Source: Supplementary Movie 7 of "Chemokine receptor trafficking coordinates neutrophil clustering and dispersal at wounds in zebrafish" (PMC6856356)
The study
The authors wound the fins of living, anaesthetised zebrafish larvae, 3 days old, and film neutrophils to test how the chemokine receptors Cxcr1 and Cxcr2 behave in the cell and affect migration.

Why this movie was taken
To follow Cxcr1 in many neutrophils lying at different distances from a wound. In Tg(lyz:Cxcr1-FT) larvae, neutrophils express Cxcr1 fused to a fluorescent timer; only its fast-maturing sfGFP (green) is shown, marking where the receptor is in the cell. sfGFP is quenched in acidic compartments. LTB4, a different attractant, was put in the bath to bring neutrophils into the ventral fin beforehand; the fin was wounded 30 min after LTB4 addition. One view, two parts in sequence, labelled PRE-WOUND and POST-WOUND, with a gap between them. Post-wound imaging starts within 15 min of wounding and lasts 1 h. Confocal projections, 30 s per frame, no printed clock. CHT = caudal hematopoietic tissue; VF = ventral fin; WOUND is labelled. Scale bar 25 µm (stated).

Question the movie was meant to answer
How is Cxcr1 distributed within neutrophils before and after wounding, and does this vary with the cell's position relative to the wound?

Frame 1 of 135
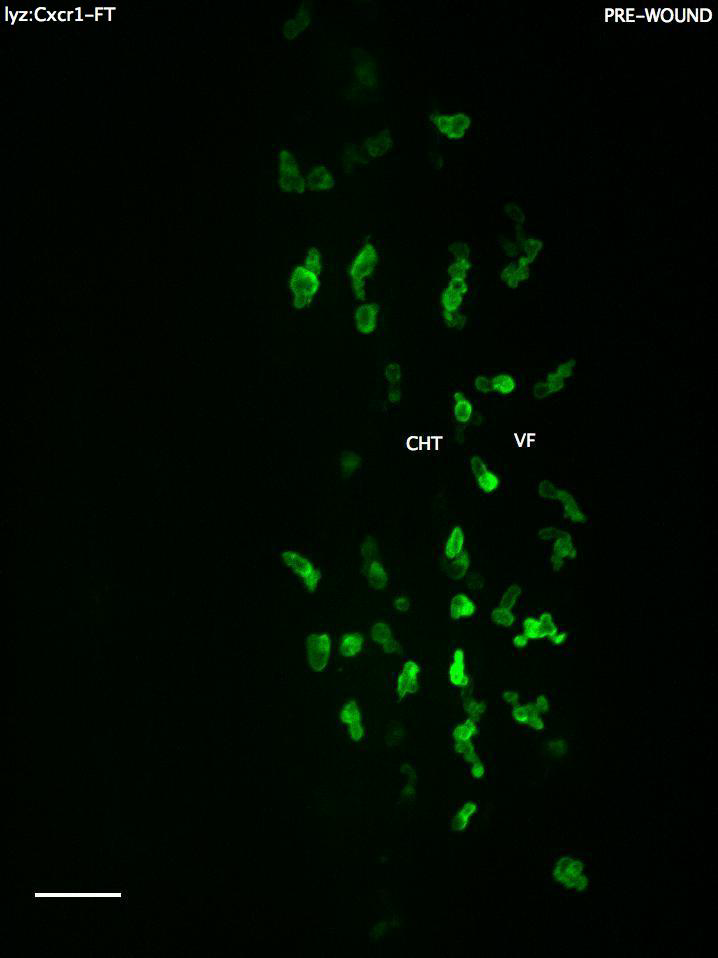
Neutrophils at rest with respect to injury occupy the caudal hematopoietic tissue (CHT), where blood cells are made and stored in the larval tail, and the adjoining ventral fin, a thin fold of skin and mesenchyme. They crawl by protruding at the front and contracting at the rear, steering with G protein-coupled receptors. Cxcr1 senses Cxcl8-family chemokines, which damaged tissue can release. In other work, ligand binding makes such receptors signal, then often leave the surface by endocytosis, so receptor location can report whether a cell has met its chemokine. Because sfGFP is quenched in acid, receptor sent to acidic compartments should dim.

LTB4, acting through a different receptor, has placed cells in the fin in advance, so wounding can test whether Cxcr1 responds differently near and far.

Before wounding, Cxcr1 appears largely at the plasma membrane: many neutrophils in both CHT and fin show a bright rim around a dimmer interior. Several fin cells are lobed or branched, suggesting active crawling or squeezing through tissue, while many CHT cells are more compact. The brightest cells look filled, so internal receptor cannot be excluded there; brightness differences between cells probably reflect expression and depth. Receptor distribution shows no obvious gradient from CHT to fin yet.

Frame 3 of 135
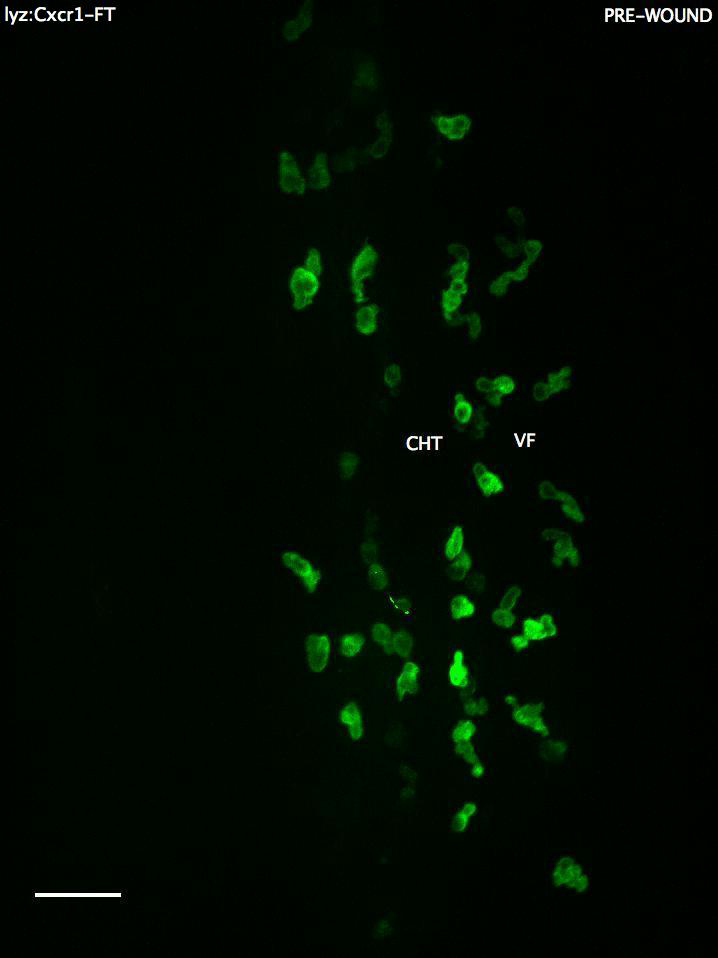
Neutrophils in the ventral fin are actively remodelling their shape before any wound, while Cxcr1 stays mainly at the cell edge. Over this minute, one fin cell stretches from a compact, lobed body into a long, constricted chain whose end advances a few micrometres toward the CHT, and another draws in its side lobes and becomes more compact. Probably actin-driven protrusion and myosin contraction are pushing these cells through tight spaces in the fin, with LTB4 keeping them motile. The moves share no direction, as expected with no wound to orient them.

Most CHT cells change less, though a few dim ones shift or reshape. Because the outline signal persists through these deformations, crawling alone does not visibly clear Cxcr1 from the membrane. The bright streak beside a dim CHT cell appears in only one frame, so it cannot be read as receptor clustering.

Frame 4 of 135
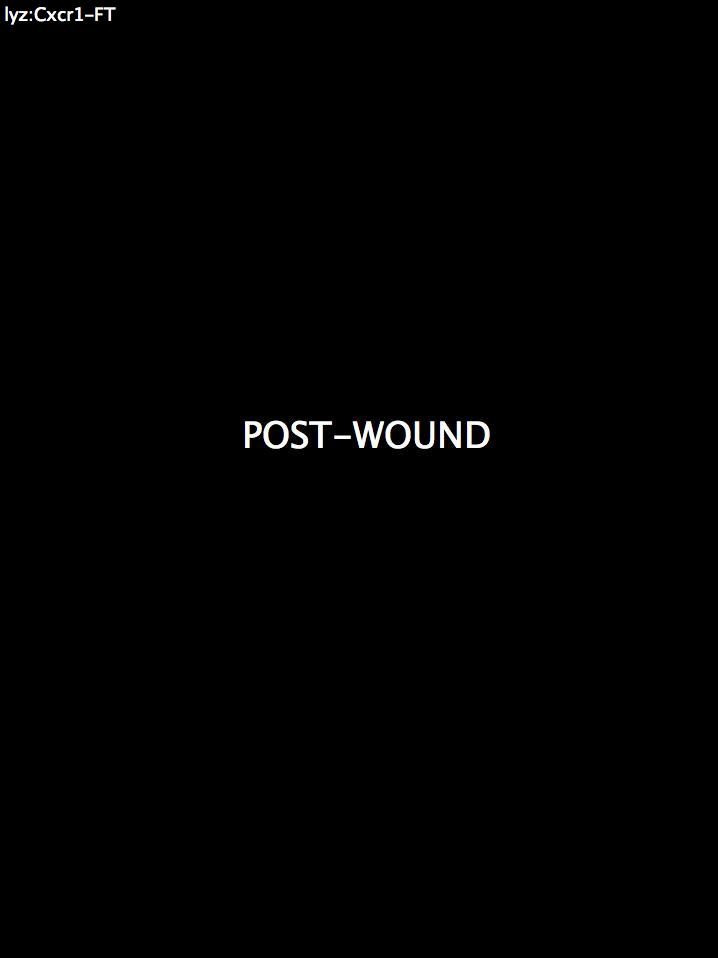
The fin is wounded in the unfilmed interval marked by this title card, so no neutrophil behaviour can be read from it; the absence of cells is an edit, not a loss of Cxcr1. Up to 15 minutes of the response pass unseen. In other work, damaged zebrafish fins release early signals such as ATP and hydrogen peroxide within minutes, and neutrophils can begin to orient in that time. Chemokine may also reach the nearest cells, and receptor endocytosis can take only minutes, so the first post-wound image may already show a response rather than a starting state.

The last pre-wound cells, with Cxcr1 outlining their edges in both CHT and fin, are therefore the baseline. If wound-derived chemokine drives Cxcr1 inward, fin cells near the damage should lose their rims and gain internal spots or dim, while distant CHT cells keep theirs. The compact CHT cells barely moved before the cut, so they may still be recognisable afterwards and serve as their own controls; the restless outer-fin cells probably will not be.

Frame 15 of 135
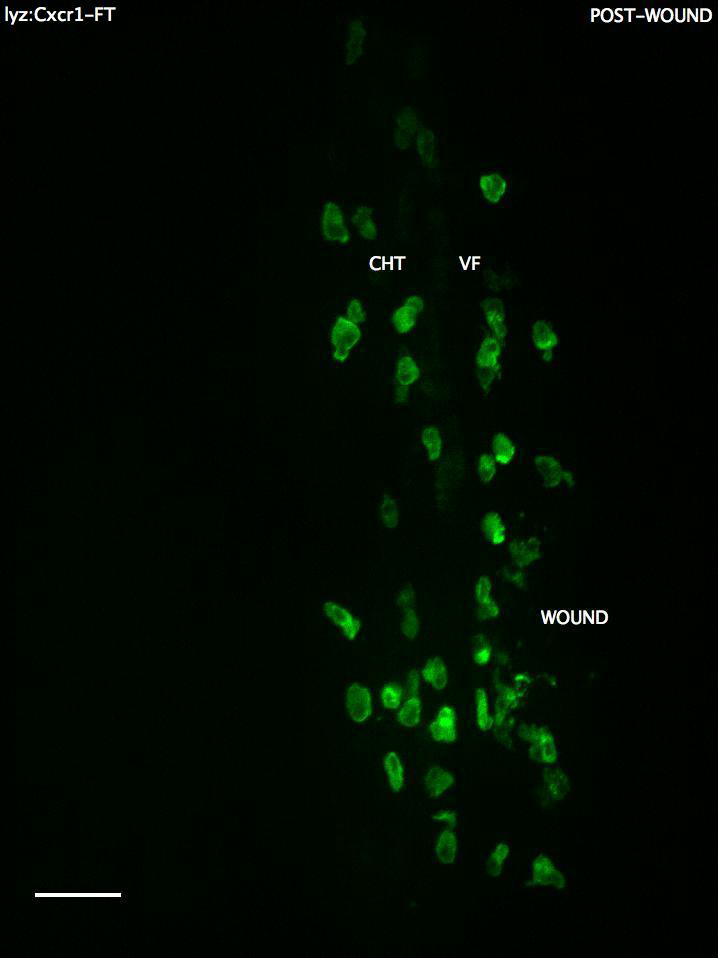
Neutrophils nearest the wound now carry Cxcr1 differently from distant ones, only minutes into post-wound imaging, which itself began up to 15 minutes after injury. Along the damaged fin edge, several cells are ragged and dim, with patchy or speckled receptor and no continuous rim. In the CHT, many cells sit in the same arrangement as before wounding, so they are probably the same cells, and they still have outlines. A few bright fin cells next to the CHT also seem to reappear, shifted about 5 µm toward it as if the cut fin had contracted; the outer-fin cells cannot be matched.

This is what would be expected if Cxcl8-family chemokine from damaged tissue reaches the closest cells first and drives Cxcr1 into endosomes, where acid would then dim sfGFP. The speed is notable: in other zebrafish tail injuries cxcl8a transcripts rose only from 30 minutes to 1 hour (PMC5470028), so so early a change would need ligand made or released sooner.

The pattern is not uniform: some fin cells between CHT and wound remain rimmed, and a few concentrate signal in a bright patch on one side. Thin, flattened cells would also look dim and ragged, and the small bright pieces beside the wound may be fragments of the kind neutrophils shed near wounds (PMC8298094), so the rims need following.

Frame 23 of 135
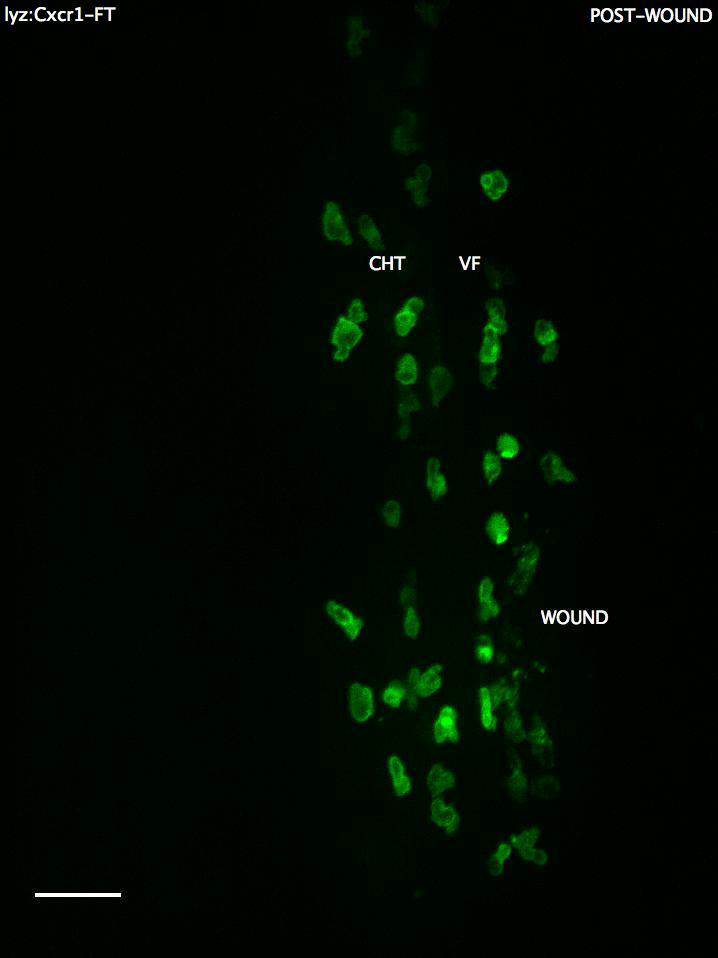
Neutrophils at the wound edge lose more of their Cxcr1 outline over these 4 minutes, while most CHT cells keep theirs. Below the wound label, a cell with a clear rim at the start becomes part of a group of stretched, dim cells with scattered bright spots; they mingle too closely to follow each one with certainty. Just above the label, two ragged patches, either two cells or the two halves of one, draw together into a single elongated body with speckles along it.

Chemokine-driven endocytosis, with sfGFP then quenched in acidic endosomes, is the likely cause; the spots may be receptor in compartments not yet acidic. Thinning of stretched cells could add to the dimming, but fin neutrophils farther along reshape strongly and still show outlines, which weakens shape as the sole explanation. Adjacent bright cells barely change, arguing against a general loss of focus or bleaching.

Distance alone does not set the response: a bar-shaped cell bordering the dim group stays bright and rimmed, perhaps because it lies at another depth or meets less chemokine.

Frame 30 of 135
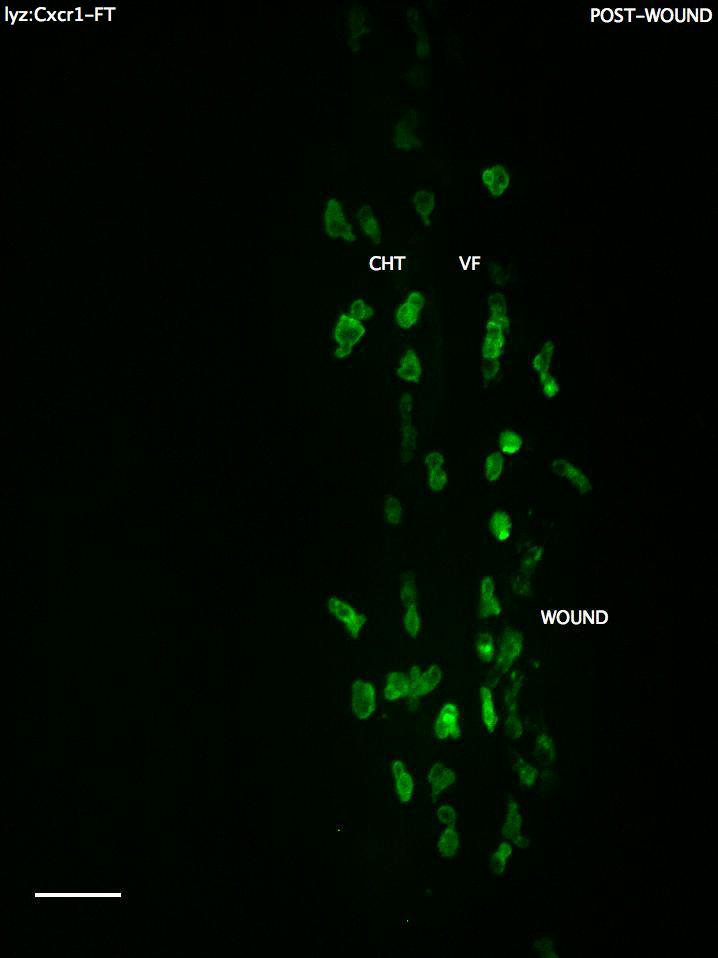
Fin neutrophils are now moving while those closest to the wound still lack a continuous Cxcr1 outline, so whatever removes receptor from the rim does not stop crawling. Over these 3.5 minutes, a cell farther along the fin narrows into a constricted chain whose front advances roughly 10 µm toward the wound level, and its neighbour stretches toward the outer fin. Both keep signal at much of their edge. Probably chemoattractant biases actin protrusion at the front while myosin squeezes the rear.

The ragged body beside the wound separates again into the two dim, speckled patches seen at first, which suggests two cells in loose contact, though one stretched cell with a thin bridge is possible. Just below it, a thicker, brighter cell with patchy signal emerges from the dim group and extends toward the wound, so some earlier dimness probably reflected flattening or depth rather than receptor loss alone.

Most CHT cells stay rimmed. Dim shapes there that appear as a streak or vanish between frames are probably neutrophils carried by blood flow.

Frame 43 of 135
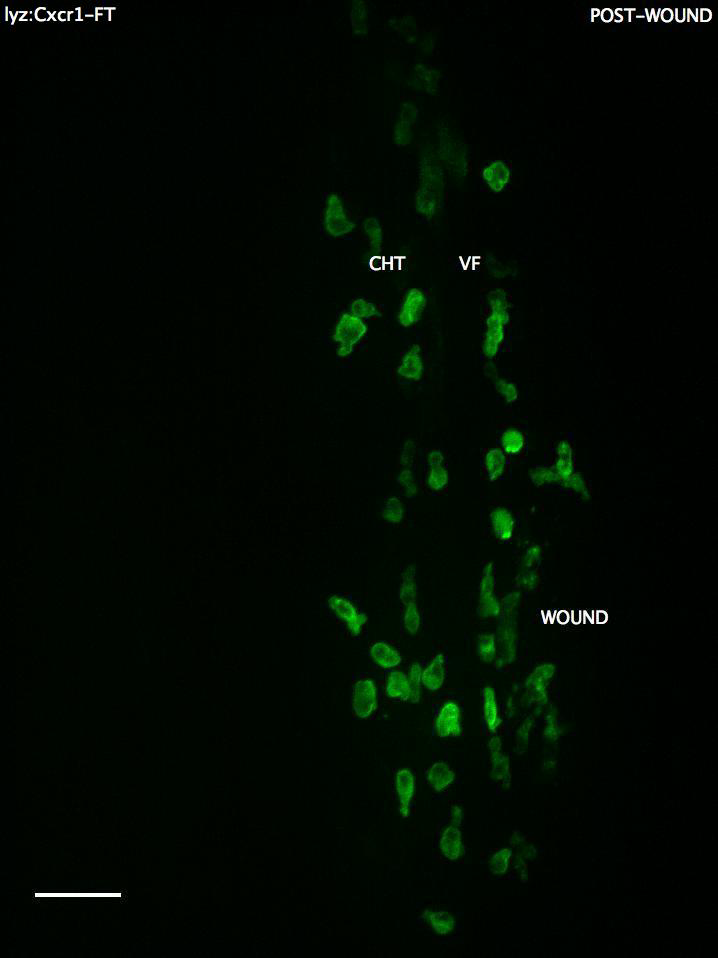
Fin neutrophils are converging on the wound from both sides over these 6.5 minutes, which fits a guidance cue centred on the damage better than the undirected movement before it. One outer-fin cell splits its front into two arms, resolves into one body and advances about 25–30 µm to meet or overlap a neighbour. The split probably reflects competing actin-rich fronts. From the opposite side, a dim cell covers a similar distance along the fin, and another cell appears to advance ahead of it.

The outer-fin cell keeps edge signal as it travels, though it looks patchy once it meets its neighbour, so migration does not require full loss of surface Cxcr1. Cells beside the wound remain dim and speckled. The dim cell arriving from farther away was already faint, so low brightness alone cannot prove internalisation.

Two compact, bright fin cells hardly move, so responsiveness varies. CHT cells mostly stay rimmed; a rimmed cell newly visible there may have arrived in the circulation or from another depth.

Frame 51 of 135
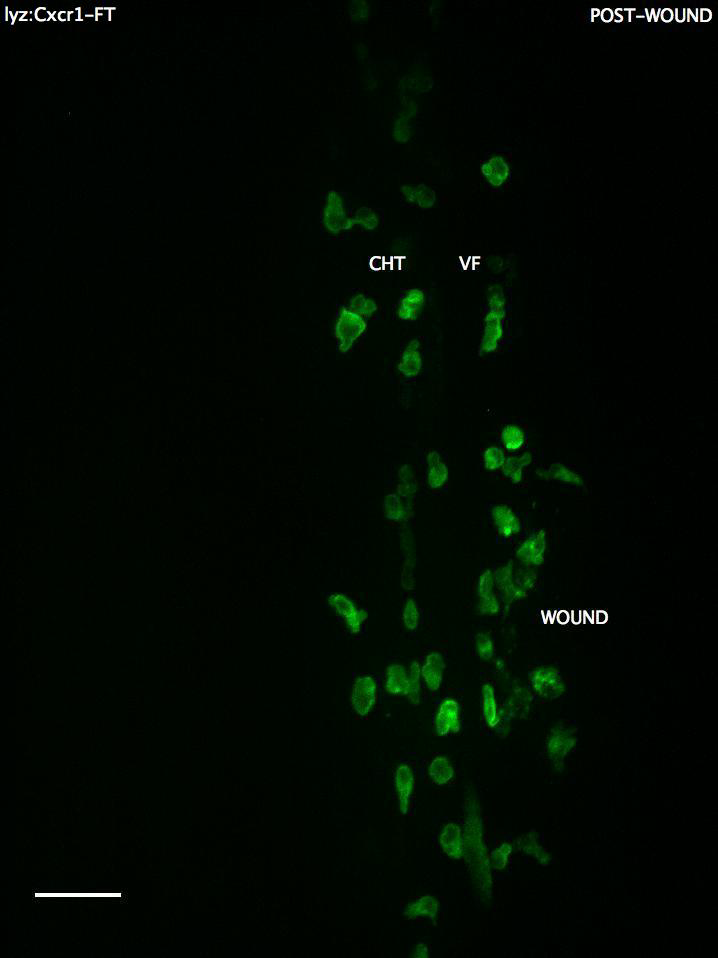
Neutrophils are gathering at the wound edge, and Cxcr1 there is now more clearly in discrete spots rather than a rim. Just below the wound label, a stretched, patchy cell rounds up within about 2 minutes and keeps several bright spots with no continuous outline. Because it is now compact, flattening alone no longer explains the missing rim, which strengthens the case for receptor in internal vesicles, although clusters on a ruffled surface would look similar.

One cell of the outer-fin pair separates and crawls roughly 25 µm to join the dim cells above the label, including one that moves up from beside the wound. It arrives patchy, but overlap prevents a clean reading of its receptor. Another fin cell slips past the stationary bright cell toward the wound with much of its outline intact. Both probably follow wound attractants, and local neutrophil signals such as LTB4 could reinforce the gathering.

Most CHT cells remain rimmed; one leaves its position and cannot be traced through a cluster.

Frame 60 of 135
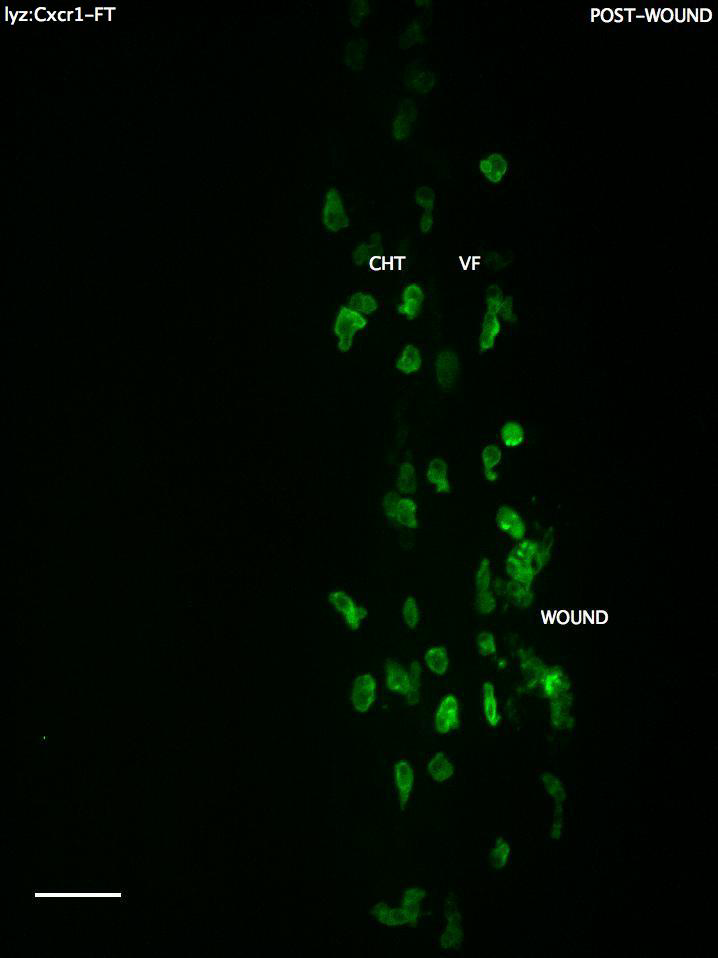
Neutrophils are consolidating into two clusters at the wound edge, one on each side of the label, and they converge from opposite directions along the fin. The cell that had slipped past the round neutrophil crawls with its Cxcr1 outline visible, climbs over a second bright, stationary cell and is lost in the upper cluster within about 3 minutes. An outer-fin cell follows, crawling roughly 20–25 µm in about 4.5 minutes to join the same cluster, while a neighbour of the round, spotted cell closes on it and the two merge into one mass. From farther off, a dim, beaded cell stretches and advances its front about 20 µm toward the wound.

The upper cluster is thus building beside a neutrophil that does not move. In other zebrafish wounds, swarms begin around a pioneer cell that stops and rounds up (PMC8298094), and clustering cells make LTB4 that draws in more (PMC7372224); any LTB4 remaining from the bath could blunt such a local gradient.

Cxcr1 in both clusters appears as bright spots and broken outlines, consistent with receptor held in vesicles. The brightest patches probably come partly from overlapping cells, so they do not show receptor returning to the surface. The bar-shaped cell stays rimmed beside the wound, and most CHT cells also keep rims.

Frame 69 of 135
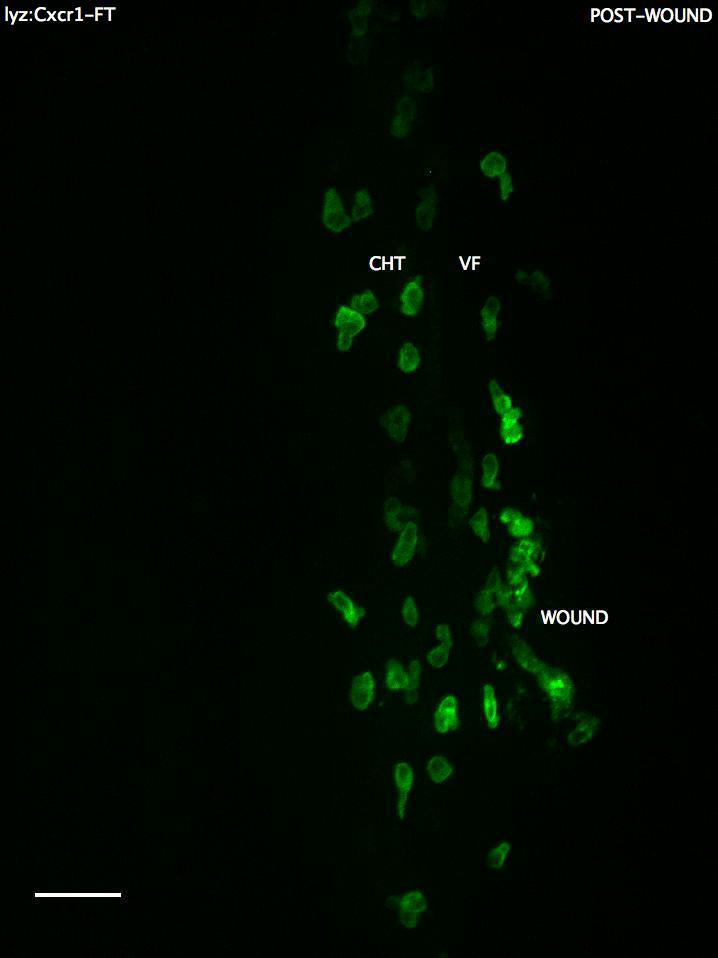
Neutrophils are now being recruited to the wound along the fin and from the CHT side too. A fin cell stretches into a thin-tailed shape after the first 2 minutes, pulls away from its neighbour and moves its front about 20 µm to reach the bright, stationary round cell. Meanwhile a rimmed cell at the CHT's fin-facing border elongates, becomes dim and irregular, and crosses nearly 20 µm into the fin toward the upper cluster. Squeezing through tissue or changing depth could explain its lost outline as well as receptor internalisation.

The dim, beaded cell meets the lower cluster; soon afterward an elongated cell with internal spots and some edge signal lies just outside it, possibly the same cell turning outward. The clusters also extend toward each other, with speckled Cxcr1 persisting among ring-like outlines that may be packed cell edges, so surface receptor is not necessarily gone.

The bar-shaped cell and most CHT cells keep rims. Within the CHT, one dim cell moves away from the wound's level while a rimmed one moves about 13 µm toward it, so motility there is mixed.

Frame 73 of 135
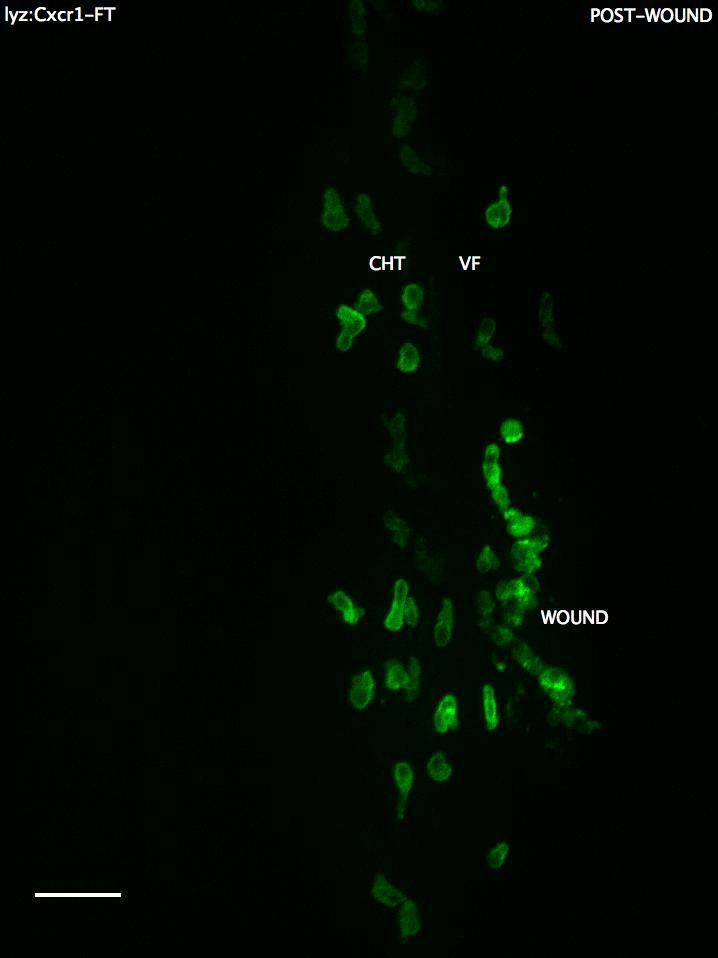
Neutrophils farther along the fin are now streaming toward the wound almost head to tail, and they keep a visible Cxcr1 outline as they crawl. The cell that had reached the stationary round neutrophil slides past it within a minute, pulls free and moves roughly 20 µm in all. The cell ahead of it closes on the upper cluster, leaving a near-continuous file. Shared wound cues probably steer both, though signals from the leading cells could contribute.

The most distant bright fin cell shows the crawling cycle clearly: its body flows into its forward extension and moves about 14 µm woundward, leaving a thin tail and keeping its rim. So rapid movement itself does not clear Cxcr1, which again favours a local wound effect.

At the lower cluster, the outlying cell stretches against the mass and loses its clear outline; flattening or internalisation could explain this. A CHT cell shifts about 17 µm along the CHT, still rimmed, while the bar-shaped cell is unchanged.

